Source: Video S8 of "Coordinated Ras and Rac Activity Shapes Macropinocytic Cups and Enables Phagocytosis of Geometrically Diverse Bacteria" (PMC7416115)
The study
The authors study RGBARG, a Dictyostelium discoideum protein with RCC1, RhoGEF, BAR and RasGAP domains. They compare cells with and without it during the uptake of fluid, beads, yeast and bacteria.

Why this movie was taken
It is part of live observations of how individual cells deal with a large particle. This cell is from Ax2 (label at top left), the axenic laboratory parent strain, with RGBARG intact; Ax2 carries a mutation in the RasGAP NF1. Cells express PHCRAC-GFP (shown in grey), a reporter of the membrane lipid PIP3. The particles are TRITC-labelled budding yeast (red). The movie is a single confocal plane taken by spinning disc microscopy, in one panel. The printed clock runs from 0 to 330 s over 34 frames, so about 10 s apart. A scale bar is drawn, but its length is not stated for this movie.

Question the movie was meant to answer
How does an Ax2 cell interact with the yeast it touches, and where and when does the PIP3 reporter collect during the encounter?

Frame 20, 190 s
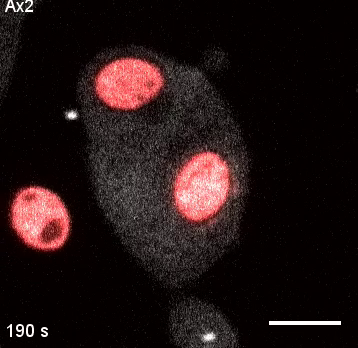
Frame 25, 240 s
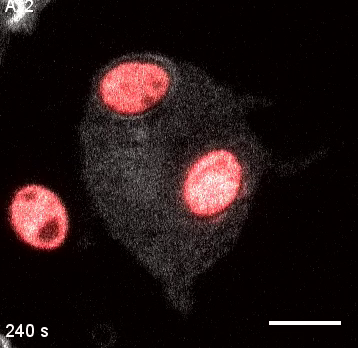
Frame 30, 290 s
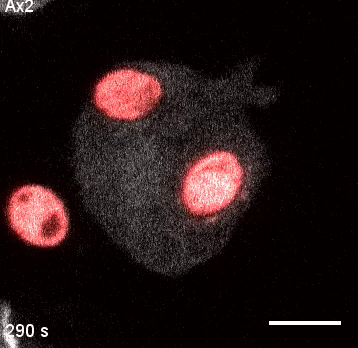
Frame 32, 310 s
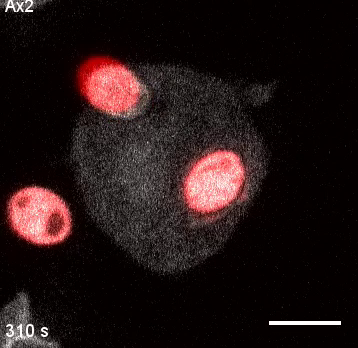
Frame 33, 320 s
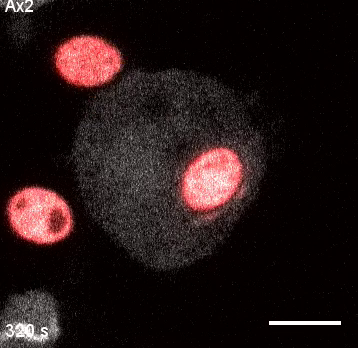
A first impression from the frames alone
A weak second reporter rim appears after the coat was lost and precedes uncovering. Frames: the yeast surroundings are bare at 190-210 s. A faint rim then appears at about 220-230 s, is visible on several sides at 240-260 s and fades by 270-280 s. Uncovering starts at about 260 s, and the older phagosome shows no comparable rim. Inference: a failed second attempt by a cup still open to the plasma membrane, a late PI(3,4)P2 or PIP3 wave on a sealed phagosome, or a signal linked to reopening. Its timing just before release makes it a possible marker of an unsealed cup.

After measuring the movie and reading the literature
A swallowed yeast is re-coated before it escapes
In one amoeba that had seemingly swallowed a yeast cell, the signalling-lipid coat around the yeast vanished, came back more weakly for about 50 seconds, and faded as the yeast became uncovered, shortly before it was expelled.

Everything here rests on one escape; whether the yeast's compartment was ever open before it was visibly uncovered could not be tested, for want of outside dye, a membrane marker or more planes.

When an amoeba swallows a yeast, the cup membrane carries the lipid signal PIP3, which normally disappears once the cup closes. In this Ax2 cell the yeast seems to be taken in, loses its coat, and is later expelled. Does a second, fainter coat appear between?

It does. After the first coat faded, reporter beside the yeast fell below that of the local cytoplasm at 190-210 s. From 220 s it rose again, to 1.4 times cytoplasm on the inner side at 260 s, and more strongly on the right, from 29-41 to 73 grey levels at 250 s, then faded by 280 s. It is visible as a ring. The right arc is the firm part: an older yeast in the same cell shows nothing like it there, whereas on the inner side only two frames exceed that yeast's range, and its own values are highest at those frames. The outer-left side rises little. The free cell edge does not change.

In this plane the last bare sector closed near 120-130 degrees at 130 s, and the first to reopen, at 260 s, was close by at 150-160 degrees. The cover had already thinned at 210 s. While the rim was present the yeast moved about 13 pixels towards the cell centre, having moved outward just before; it stayed there after the rim faded. The likeliest account, an inference, is a cup never securely sealed that tried again weakly and failed. A late wave on a sealed phagosome remains possible. So does tilt: the yeast's outline shortens steadily, though edge sharpness and outline change one way while the rim rises and falls.

In Video S9 neither of two yeast retained by a mutant cell regains its coat, but one is followed only about 20 s after loss. Use as a marker is untested.

The source paper reports PIP3 dissipating and yeast escaping in 22% of attempts, not a return; Figure 6C shows another cell, and Figure S2F treats patch lifetime as a single interval. In neutrophils, PIP3-reporter pulses are already tied to reopening and incomplete sealing, and Dictyostelium cups on budded yeast are known to retract and advance again. A relevant bead paper could not be read. This is a real single event: a new case of a known kind.

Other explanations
(a) Sealed phagosome with a late PIP3/PI(3,4)P2 wave, then fusion with the surface. About 22%. For: no bare sector in the plane at frames 15-26. Against: 0 of 2 S9 yeast and yeast B show such a wave; reopening is beside the closing site; the cover thins first. An opening outside the plane cannot be excluded.
(b) Movement or tilt bringing an already labelled part of the cup into the plane. About 15%. For: single plane; the long axis shortens 77 to 73 px over frames 22-31; a dark inclusion shifts; yeast edge width rises slightly, 3.69 to 3.82 px. Against: these changes are one-way (edge width 3.89 px at frames 29-31) while the rim rises and falls; 9 of 12 sectors peak at frames 26-27. If true, the cup membrane was still labelled elsewhere.
(c) Two layers of cytoplasm or cortex, bleed-through or gain. Under 5%. Against: rim reaches 73 where thick cytoplasm is about 40; extracellular yeast C has a halo of about 1 grey level; free edge flat.
(d) Fusion of the PHCRAC-positive vesicle seen at frames 22-23. Under 5%. It dims as the rim rises but lies on the inner side, whereas the rim begins on the right; no contact is seen.
PHCRAC reports both PIP3 and PI(3,4)P2 (PMC3022777), so the lipid is not identified.

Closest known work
Nearest: PMC12444860 (opened, passages; Muir et al. 2025, J. S. King an author). PHAkt-eGFP fades and returns in pulses on about 12% of zebrafish neutrophil phagosomes; 27 of 138 (19.6%) visibly reopened during a pulse; about 20% of human neutrophil phagosomes took up outside dye; a few bacteria were released. Same: fade, return, reopening, release, and the incomplete-sealing explanation. Differs: neutrophils, bacteria and beads, repeated pulses, mostly recapture.
PMC3022777 (opened, passages; 2010): Dictyostelium cups on budded yeast, with PHcrac, extend, retract, extend again, or release. Same: organism, prey, reporter, repeat attempts. Differs: openly incomplete cups arrested at a bud neck; no loss and return of PHcrac on a seemingly enclosed unbudded yeast in the passages read.
PMC2920849 (opened, passages): actin flashes on Cryptococcus phagosomes oppose expulsion. Differs: actin, live prey, hours.
PMC7416115 (source, opened): failure rate only.
Giorgione and Clarke 2008 (PHcrac and latex beads) was seen only as a citation, not found openly and not read; it may hold a closer precedent.
Left as new: one Dictyostelium example, with timing, of coat loss and weak return on a seemingly enclosed yeast before escape.

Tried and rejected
Halo or bleed-through: yeast C halo about 1 grey level. Drift: C still. Cell-wide reporter or focus change: free edge/core flat. Focus at the yeast: edge width changes little and one-way. Thin-layer overlap: rim brighter than thick cytoplasm. Failed measures: the red-channel mask in a check merged the bright first coat with the yeast and was replaced by a TRITC-minus-GFP mask; the first gap test in a check gave no result because yeast C lies at the image edge, redone; edge sharpness in a check returned no value, redone in a check. Frame 32 has the yeast doubled by movement between channels, so its inner value (+21) was not used. The ring measure followed loss of the first coat in both S9 yeast, so it can detect a rim.

